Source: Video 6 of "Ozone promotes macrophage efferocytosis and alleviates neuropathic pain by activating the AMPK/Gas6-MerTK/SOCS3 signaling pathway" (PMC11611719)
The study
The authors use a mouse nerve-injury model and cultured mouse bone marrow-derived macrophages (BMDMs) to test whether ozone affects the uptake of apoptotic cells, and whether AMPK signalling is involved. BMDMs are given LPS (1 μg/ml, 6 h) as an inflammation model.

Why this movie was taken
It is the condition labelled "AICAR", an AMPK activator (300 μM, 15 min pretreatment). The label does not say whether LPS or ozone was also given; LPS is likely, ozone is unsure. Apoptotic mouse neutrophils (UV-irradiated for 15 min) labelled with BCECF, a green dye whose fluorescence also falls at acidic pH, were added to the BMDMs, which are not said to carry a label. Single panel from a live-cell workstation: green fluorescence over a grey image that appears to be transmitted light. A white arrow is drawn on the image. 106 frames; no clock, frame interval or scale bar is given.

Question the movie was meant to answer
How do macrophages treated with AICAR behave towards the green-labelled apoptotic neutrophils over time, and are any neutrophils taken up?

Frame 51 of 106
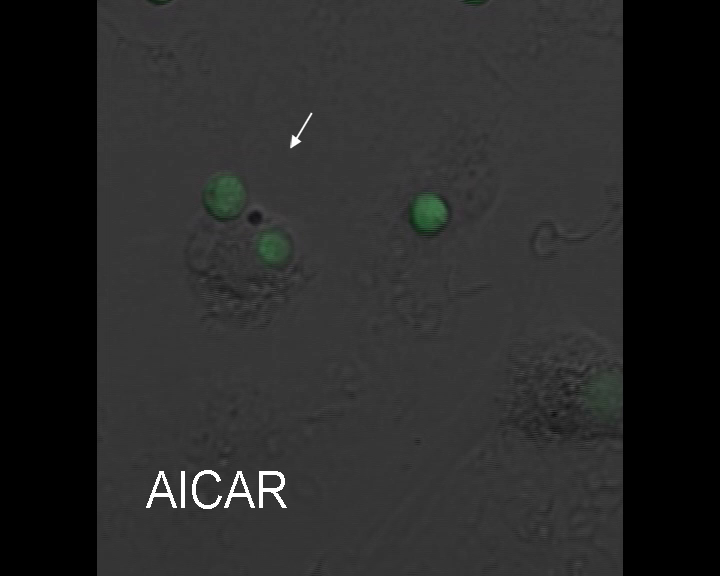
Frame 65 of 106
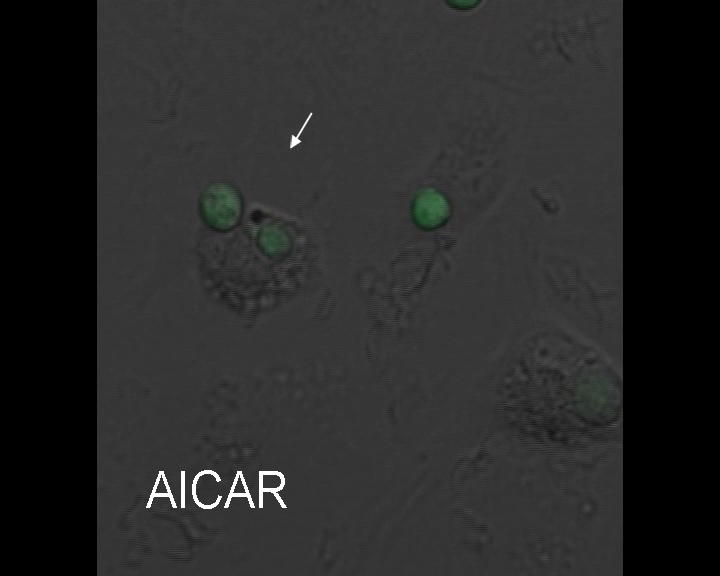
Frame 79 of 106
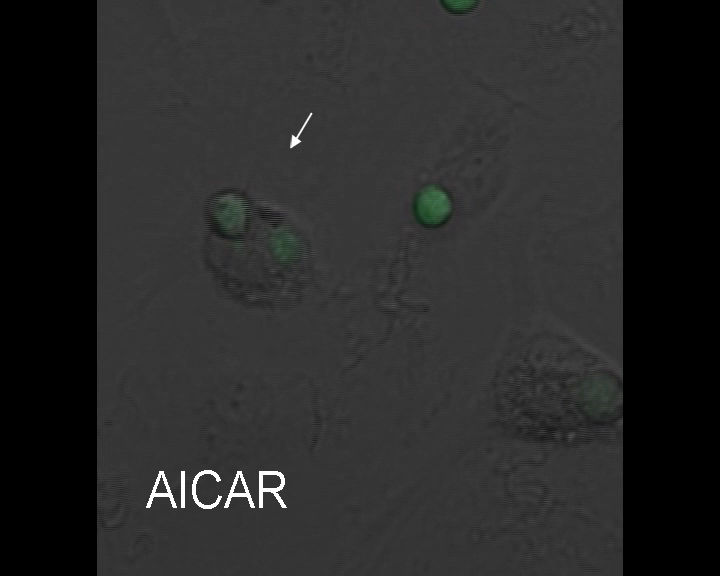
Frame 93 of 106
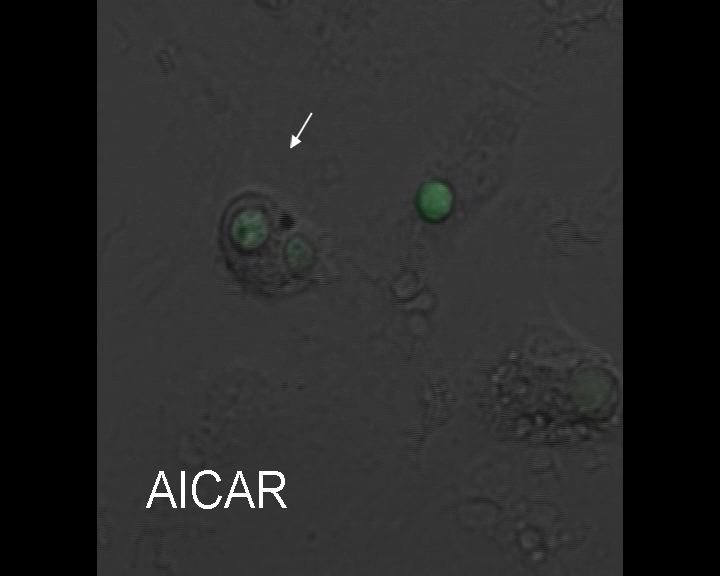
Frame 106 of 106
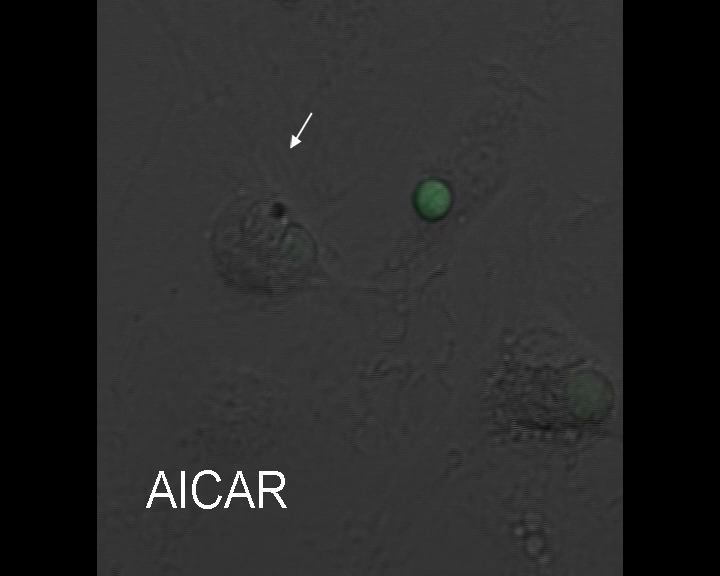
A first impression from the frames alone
Two corpses engulfed about 45 frames apart lose their label almost together, and the later meal goes first. The flank corpse is probably enclosed around frame 45 and keeps dim BCECF for about 55 to 60 frames. The upper corpse appears enclosed around frames 89-93 and is dark by frame 102, before the flank corpse goes dark between 104 and 105. If each phagosome matured on its own fixed clock, the older meal should fade first and the losses should be far apart. The near coincidence, as the host re-spreads, suggests a host-wide trigger such as a lysosome fusion wave, or an upper corpse that was already fragile. Host flattening that moves both corpses out of focus is the main rival.

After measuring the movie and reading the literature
Two eaten corpses lose their dye close together
Two dead neutrophils in one macrophage lose their green dye about four frames apart, but with one such pair and five sudden losses seen elsewhere, two of them in cells that looked uneaten, this is not evidence of a trigger shared across the macrophage.

What could not be tested comes first. There is no z-stack, second dye, membrane-integrity dye or host lysosome marker, and none of the five other movies opened contains a matched macrophage with two clearly enclosed corpses. The claim of shared timing therefore rests on one pair.

The pair itself is real. The flank corpse halves in green over frames 44-48, fitting enclosure near 45; host surrounds the upper one by about frames 88-93. Upper green falls from 16,682 at frame 98 to zero at 102. Flank green falls from 14,105 to 1,681 between 104 and 105, leaving a faint patch. Other corpses in the same frames do not step, and a dark bead on the host stays sharp.

The approach to the loss is not simple. The upper corpse fades about eight-fold before it looks enclosed, then rebounds four-fold; the flank does the reverse, then rebounds too. Levels over frames 85-98 are anticorrelated, r = -0.95, and no other pair matched this in 235 windows; but step-to-step changes agree less, -0.66 there and -0.42 over 85-104. I infer that the host tilts or rocks as it rounds and re-spreads. This makes focus a serious rival, strongest for the upper corpse, whose transmitted contrast dies away. It is weaker for the flank corpse, whose vacuole outline is still visible when green collapses.

Sudden dye loss is ordinary in this assay. Five neutrophils, four in the LPS+Ozone movie and one in the Ozone movie, collapse within about three to six frames. Two of the five looked uneaten and left pale ghosts. Other corpses fade slowly, so sudden loss is common but not universal. Two corpses touching one LPS+Ozone macrophage collapsed 34 frames apart, but I could not show that both were enclosed, so this argues only weakly for independence. Chance alone would give a gap of four frames in roughly 8-19% of pairs over 106-46 frames, and 46% in a 17-frame window.

The source paper shows only single-time fields and uptake indices. Uptake out of step with acidification is reported (PMC7612538), as is label loss inside BMDMs (PMC9184625) and leakage in secondary necrosis (PMC8720079, PMC10657445). What remains new is one coincidence. A host-wide trigger is neither needed nor excluded. The useful caution, from two cells that looked uneaten, is that vanished green is not by itself proof of digestion.

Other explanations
1. Host flattening/tilt moving corpses out of plane, about 30%. FOR: see-saw in levels, r = -0.95 with roughly constant sum (mean about 19,700); upper transmitted contrast falls (SD 16 at 88 to 5.4 at 102) as the host re-spreads. AGAINST as sole cause: flank green falls over 8-fold in one frame while its vacuole outline stays visible; bead, neighbour and edge corpse steady. The see-saw weakens in first differences. It most likely explains dip and rebound and may explain the upper loss.
2. Separate phagosome acidification/digestion on independent clocks, about 10%. FOR: the flank halving at 44-48. AGAINST: both brighten before loss; not separable from lysis without another dye.
3. Host-wide trigger, about 9%. FOR: timing of one pair and host re-spreading. AGAINST: the flank brightens (98-104) while the upper goes dark, though focus could mask a shared change; the V3 pair argues weakly against.
4. Bleaching, splice or display artefact, about 1%: in-frame controls smooth, frame differences uniform. Low-level chroma is zeroed by the video, which exaggerates a final step.
5. Leak into host cytosol: no rise seen, but low-level chroma is lost, so the test is insensitive and is not counted.

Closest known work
Nearest opened: PMC7612538 (passages), CharON: successive corpses in one macrophage, uptake 'not always synchronized' with acidification. Same: several meals with separate digestion timing. Differs: ratiometric pH probe, no paired sudden loss. PMC9184625 (passages): GFP of UV-apoptotic Jurkat cells diminishes in BMDMs through acid and degradation. Differs: GFP, population data. PMC8720079 (passages) and PMC10657445 (passages): permeabilization, efflux and swelling in secondary necrosis. Differ: not neutrophils in macrophages. PMC11581207: abstract seen only, phagolysosomal breakdown of a corpse membrane in C. elegans. Left as new: only the 4-frame coincidence of one pair, which I did not find in print (searches 27-31, 36, 37) and which chance or focus can explain.

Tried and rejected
Overlay saturation as cause of the upper dip: grey and green excess not negatively coupled. Global focus jump and bleaching: controls steady. Cytosolic release: none detected, test insensitive. V5 top-right apparent loss: a green cell is seen at frames 3-11 and a pale one from about 14, at the crop edge after a gap, so identity is not secure and it is not counted. V4 lower-right green flickers with focus and is not counted as an abrupt loss. Swelling before loss as a general rule: dropped as inconsistent. V3 as proof of independence: downgraded because enclosure is unproven. Area zero at frame 63 for the AICAR pair is a segmentation failure. Linking of tracks in a check sometimes breaks or merges cells, so its track ends are not counts of losses.

